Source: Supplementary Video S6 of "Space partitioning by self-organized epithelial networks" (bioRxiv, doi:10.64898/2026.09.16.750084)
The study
The authors seed human pancreatic duct epithelial cells (HPDE/H6c7) on a Matrigel layer, film them for days without labels by lensless holographic imaging, and test what actomyosin regulators do to the networks.

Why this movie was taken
To follow local changes in the networks with and without inhibitors. Six panels. Top row: control, ML7 (inhibits MLCK), ML141 (inhibits Cdc42). Bottom row: control, blebbistatin (inhibits non-muscle myosin II), Y27632 (inhibits ROCK). Images are binarized: white is segmented cell material, black is background; there is no fluorescent marker. The polygonal black areas enclosed by white cords are called meshes, the cords edges, and their junctions vertices. Yellow areas with "T0" and magenta lines with "T1" are the authors' marks for two kinds of topological rearrangement; green and red asterisks are also added by the authors, their meaning not known here. The red number is the clock, apparently minutes (0 to 1520, one frame per 20 min). Yellow scale bars, length not stated.

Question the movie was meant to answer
How do edges, junctions and meshes change over time, and does this differ between treatments?

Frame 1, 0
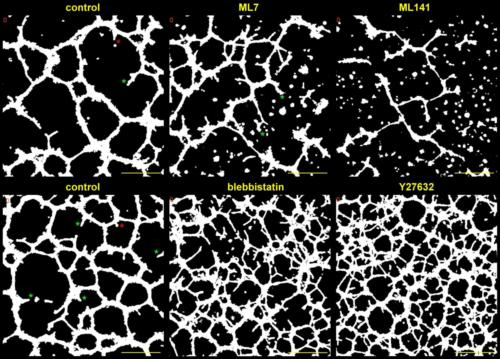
Human pancreatic duct cells on Matrigel have gathered into multicellular cords that meet at vertices and enclose cell-free meshes. In such cultures, cells generally adhere to one another and pull on neighbours and gel through actomyosin, so an edge's length and survival probably depend on the balance of tension, adhesion and cell movement. MLCK and ROCK promote myosin II activity by raising light-chain phosphorylation, blebbistatin blocks the motor itself, and Cdc42 governs actin protrusion and polarity. The inhibitors therefore ask which of these processes lets a network remodel.

Clock 0 is not the start of assembly, since networks already exist. Control cells form thick, mostly continuous cords around open meshes, although a few cords end freely inside a mesh and could be growing, retracting or recently broken. ML7-treated cells form a partial network among many isolated cells or clumps; with ML141, sparse branched cords enclose hardly any meshes. Blebbistatin- and Y27632-treated cells instead build dense networks of small meshes with thin, spiky edges, as might be expected if weak contractility leaves protrusions extended and cords uncoarsened. The two controls also differ in mesh size, so local cell density or network age could contribute, and one frame cannot show whether any edge is under tension.

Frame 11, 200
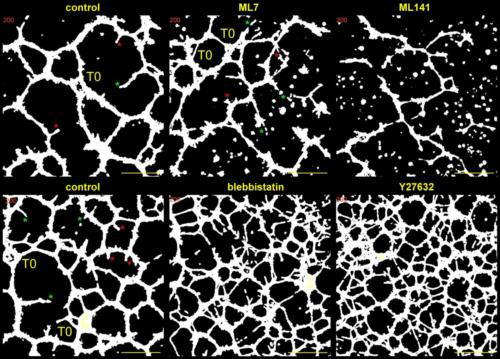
The networks are starting to coarsen by shrinking their smallest meshes, which the authors highlight as T0 while they are still open. In the sparser control, the small mesh at the central junction is highlighted at 20 to 60, is plainly open at 80, and narrows to pinholes by 200. Cells around a short perimeter probably need little movement to meet, and adhesion could then zip the gap shut.

Control cells also build and break edges. In the sparser control, two facing cord ends join by 80 and partition a large open space. Another edge below them is intact at 120 but parted at 140 with its stumps drawn back, so two meshes fuse. Such fast recoil suggests that the edge carried tension; in other cells on Matrigel, narrow clusters also break and retract, merging holes [PMC6834294]. In the denser control, a free-ended cord advances into the largest mesh, partly by taking in detached fragments.

ML7 cells narrow small meshes, and one cord tip touches a separate cluster at about 160 but loses it by 200. ML141 cells curl a cord end into a small loop and join neighbouring clusters. Blebbistatin- and Y27632-treated cells rearrange tiny meshes but keep about as many, roughly 70 and 110 per panel, so neither network has clearly coarsened yet.

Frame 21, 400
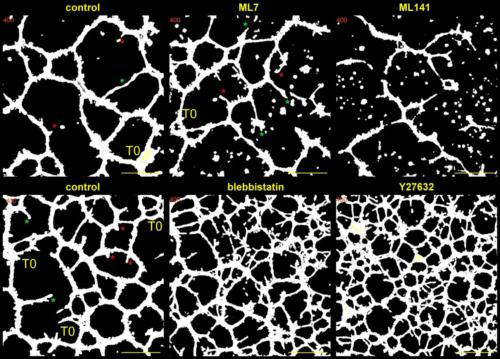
Control networks remodel by both adding and losing edges, so closing meshes is only part of their turnover. In the sparser control, the free-ended cord reaches across the large mesh, meets a sprout from the central cord at about 360, and becomes a thin, fairly straight edge. Protrusion and migration probably bridge the gap, after which adhesion and tension could straighten it. Another free end withdraws in the neighbouring mesh, leaving a detached fragment. A small mesh at the lower right, still open at 380, is highlighted as T0 at 400, so its closure is not yet seen.

In the denser control, the cord in the largest mesh stalls, but a sprout in an upper mesh extends from about 320 and lands on the opposite side by 380, splitting that mesh. The small mesh highlighted earlier at the left wall has almost filled.

ML7 cells shrink a highlighted mesh at the left to pinholes and keep a cord pointed toward a separate cluster. ML141 cells lose the edge below the small loop between about 280 and 360, perhaps because protrusion or cell supply is too weak to keep it, while a hanging branch swings toward the trunk and encloses a small mesh from about 280.

Blebbistatin-treated cells keep ragged thickets of tiny meshes and Y27632-treated cells close scattered ones, yet the number of meshes barely changes in either, so their turnover is close to balanced.

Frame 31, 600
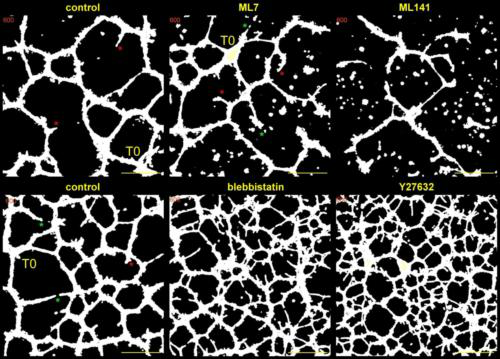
Control cells are completing a difficult new edge: in the denser control, the free cord in the largest mesh thins and parts near its base at about 440, rejoins by 500, and meets the opposite wall by 600. The stall was therefore a pause, and the temporary gap suggests that a cord can stretch faster than cells resupply it. Meanwhile its cells close a narrow mesh beside the left wall by 540 and squeeze one in the upper right corner to a slit. In the sparser control, the new thin edge is no safer: its foot separates from the central cord at 540 to 580 and is only reattaching by 600. Bridging is thus an early, reversible step.

ML141 cells overturn my suggestion that they cannot repair gaps: a branch from the central junction reaches the cord bearing the small loop between 460 and 520, and the loop collapses into a vertex. No large mesh is enclosed, because the opposite side keeps a gap. A side branch also joins the trunk at about 560, making a small triangle that begins to shrink. Cdc42 inhibition may be partial, or other protrusive pathways may compensate.

ML7 cells connect their cord to the separate cluster by about 580 and close the shrunken mesh at the left; a mesh at an upper junction is only highlighted. Y27632-treated cells lose small meshes, falling from about 110 to 96 per panel, so coarsening proceeds despite ROCK inhibition, probably through adhesion, migration and residual tension. Blebbistatin-treated networks change little in number.

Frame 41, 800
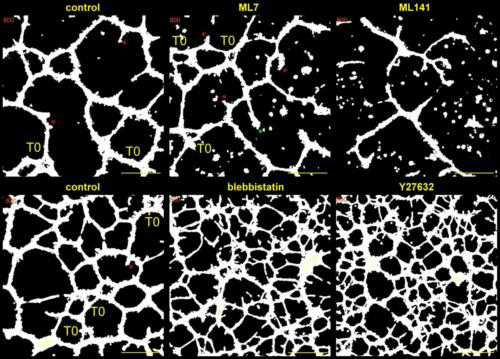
Edges are now failing as well as forming, and they fail by thinning until cell contacts give way. In the sparser control, the reattached thin edge is still joined at 700 but has parted by 720. The stump on the central cord shortens to a spike while the other end hangs free, so two meshes fuse. Withdrawal of both sides suggests the edge carried tension, though cells crawling back would look similar. Elsewhere in this panel, two meshes at the lower border, highlighted from 640, partly fill by 800.

ML141 cells lose the long right-hand edge in the same way: it is a thread at 700 and broken at 720, leaving a spike on the lower vertex. Their small triangle collapses by about 700. These cells can bridge a gap, but that bridge lasted only about three hours.

In the denser control, a free cord joins its neighbour and subdivides the upper-left mesh, and a mesh in the upper right corner shrinks to specks. The hard-won edge stays very thin and proves insecure: it comes off the left wall at about 700 to 740, reattaches, then parts at its other end by 800. ML7 cells lose an upper edge, whose remnant shortens to a stub, and narrow their highlighted small meshes without closing them. Y27632-treated cells continue to lose small meshes slowly; blebbistatin-treated cells exchange them without a clear change in number.

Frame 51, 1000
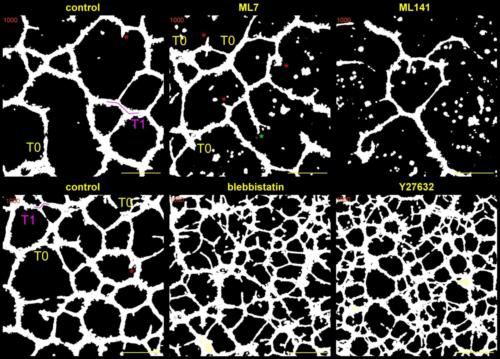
Broken networks are repairing themselves, so losing an edge need not be final. ML141 cells show this best: the spike on the lower vertex grows back to the hanging cord by about 880, and the opposite side, open since the start, closes at 960 to 980. For the first time these cells enclose a large mesh, which is still closed at 1000, so Cdc42 inhibition as applied here does not prevent it.

In the sparser control, the two ends of the edge that failed near 720 grow back and meet by 980, cutting off a mesh at the right. The authors mark a T1 beside its foot from 980, and another in the denser control from about 880. A T1 normally means that a short edge shrinks and meshes swap neighbours, probably through unequal tension at its vertices. In the denser control the segment between the two vertices does shorten by 1000, but no swap is complete.

Repair is not uniform. The denser control's hard-won edge rejoins at about 900 but is interrupted again from 940, and a long cord at the left of the sparser control thins to beads. Denser control cells squeeze a mesh near the upper left, highlighted at 940, to a remnant by 1000 and largely fill another at the upper border. ML7 cells finally fill three small meshes they had been narrowing: two along the upper cords and one at the lower left. Y27632-treated cells are down to about 85 meshes and blebbistatin-treated ones to about 65, with the remaining meshes larger.

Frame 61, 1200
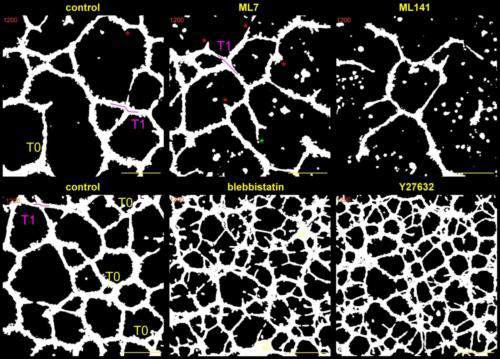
Cells now carry out T1 swaps in three panels. In the denser control, the marked segment shrinks until the vertices almost coincide near 1100, and by 1200 the foot of one cord lies on the other side of its neighbour's attachment. In the sparser control, the thin upper edge slides along the cord toward the attachment of the lower edge, so the segment between them shrinks almost to a four-way junction without swapping yet. In ML7, the newly marked segment likewise collapses and its path straightens. Unequal pull on the vertices probably drives this, though cells could also crawl along the cord; MLCK inhibition evidently does not stop the shrinking half.

The sliding edge in the sparser control is itself fragile, beaded or interrupted from about 1080 to 1200, while the beaded cord at the left heals into a continuous one. Denser control cells narrow a small central mesh without fully closing it by 1200, and their hard-won edge is still broken. Stubs beside red asterisks shorten in the sparser control and ML7, while the green-marked ML7 tip advances slightly, so the asterisks may denote retraction and growth.

ML141 cells lose their ring briefly, as its thin right side parts at 1100 to 1120 and rejoins by 1140. Their left branch thickens, and the free lower-left tail curls up and is drawn in by about 1100. Y27632-treated cells have clearer, rounder meshes; blebbistatin-treated cells still leave many free, ragged ends, suggesting incomplete bridging or broken edges.

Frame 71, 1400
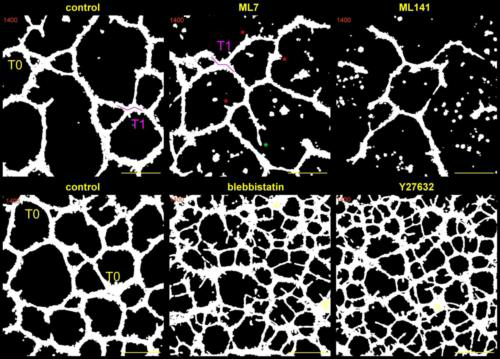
Cells now finish the remaining neighbour swaps. In the sparser control, the foot of the upper edge passes the lower edge's attachment, so a short new segment separates the two vertices on the far side, and the upper edge thickens. In ML7, the straightened junction resolves by about 1340 into a new short segment turned across the old one: the T1 is complete despite MLCK inhibition. Unequal cord tension remains the likely driver, but crawling could contribute. In both the denser control and ML7, a small mesh beside the swap then shrinks, perhaps because it now has one side fewer; the control's is highlighted as T0 from 1320 but still open at 1400. A small upper-left mesh in the sparser control is likewise highlighted at 1340 to 1380 and open, though small, at 1400.

Denser control cells fill the central mesh by about 1340. Their hard-won edge, rescued by a stub from below at about 1220, becomes a sturdy cord, but the vertical edge hanging from it thins and parts at about 1360, fusing two meshes. One cord is thus saved as another fails.

ML7 cells absorb or shorten red-marked stubs while the green-marked tip advances, supporting my retraction and growth reading. ML141 cells smooth the mesh's upper side, but its right side parts at 1380 to 1400, opening the ring again. Blebbistatin-treated cells lose a thin bridge in an upper-left mesh while forming fine cross-bridges elsewhere; Y27632-treated cells change only locally.

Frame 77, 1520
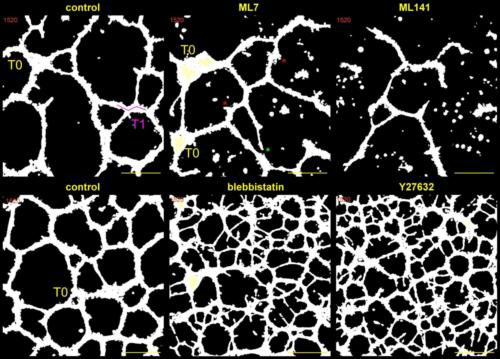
Mesh collapse and edge failure are both still running at the end, so these networks keep turning over rather than settling. Sparser control cells reduce the small upper-left mesh to specks and almost seal it by 1520, and they keep the swapped T1 arrangement. Denser control cells close the mesh beside their own T1 by 1500 and squeeze another, highlighted from 1460, to pinholes by 1520. In ML7, the two upper-left meshes beside the former T1 and one at the lower left are small but open at 1460; T0 highlights then cover them to the last frame, so they are collapsing but their closure is not seen. Their green-marked tip edges nearer the lower cord.

ML141-treated cells let the broken right side of their ring withdraw into two short stumps, and the upper right cord, which had been reaching outward, also shortens. Yet by about 1480 their left branch meets the lower-left cord and encloses a small mesh. Bridging works, but this sparse tree keeps losing its free ends, as might be expected where cords are not anchored on both sides.

Blebbistatin-treated cells rebuild the thin bridge across the upper-left mesh by 1500, so some ragged ends are edges under repair. Y27632-treated cells change only locally, and their mesh number has levelled off at about 82.

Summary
Human pancreatic duct cells on Matrigel hold themselves in multicellular cords whose pattern depends on edges forming, sliding and failing. Adhesion, migration and actomyosin tension probably set that balance, though the binary images show none of them directly. Control cells shrink small meshes to pinholes over a few hours, from the first 200 minutes to the end, and visible meshes fall from about 23 to 17 and from about 28 to 21. They also extend free cords across open meshes. New thin edges are insecure: one joins at about 360, loosens at 540 to 580, breaks by 720, regrows by 980 and is sturdy by 1400; another lands by 600, breaks repeatedly from 700 and is rescued at about 1220. One edge snaps between 120 and 140. T1 swaps finish in the denser control by about 1200 and in the sparser control by 1400.

ML7-treated cells remodel similarly, completing a T1 by about 1340. ML141-treated cells bridge one side of a large gap from about 500 to 700, enclose a mesh only at 980, and lose it by 1400. Blebbistatin- and Y27632-treated cells stay in dense networks; Y27632 meshes fall from about 110 to 82, while blebbistatin changes less in number but its meshes enlarge.

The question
The movie answers the first half fairly clearly and the second partly. Edges grow, bridge, thin, break and are rebuilt; vertices form where small meshes collapse and shift as edges slide; meshes close, fuse or subdivide. The control frames at 140, 400, 720, 1200 and 1400 show this best. The authors' T0 highlight precedes closure, so closure must be judged after it is removed.

Small-mesh collapse occurs in all six panels, so no inhibitor abolishes it. Treatments differ in architecture: sparse with ML141, dense with blebbistatin and Y27632. Wider fields in the companion Video S5 show the same contrast, and in epidermoid carcinoma cells on Matrigel both myosin-pathway inhibitors also gave smaller cell-free areas [PMC6834294]. T1 marks appear only in controls and ML7, but crowded networks could hide others. With one field per inhibitor and dissimilar controls, differences in rate remain unproven.

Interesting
1. ML141-treated cells bridge gaps, but the same long edge fails at 720, 1100 and 1380. Thin control edges also break repeatedly, yet two of them end as sturdy cords. Cdc42 may matter for thickening and keeping a bridge more than for making it. Low confidence: the tree is sparse and has few cells to recruit. Test: measure edge lifetimes at matched density, with Cdc42 knockdown and E-cadherin imaging.

2. Inhibitors of one pathway give unlike networks: ML7 leaves many isolated cells or clumps around open meshes, while blebbistatin and Y27632 give dense, fine ones. MLCK and ROCK may act on different myosin pools; in A-431 cells, ROCK inhibition lowered contractility and light-chain phosphorylation, whereas ML-7 did not [PMC6934852]. Off-target effects remain possible. Test: matched seeding, dose series, phospho-myosin staining and MLCK knockdown.

3. In three panels, including ML7, a cord's foot slides past its neighbour's attachment, and in the denser control and ML7 a small mesh beside the swap then shrinks. Losing a side may favour collapse, as in foams, linking T1 to T0. The sliding is fairly certain, the link and the driver are not. Test: cut cords by laser, measure recoil, and compare shrinkage with side number.

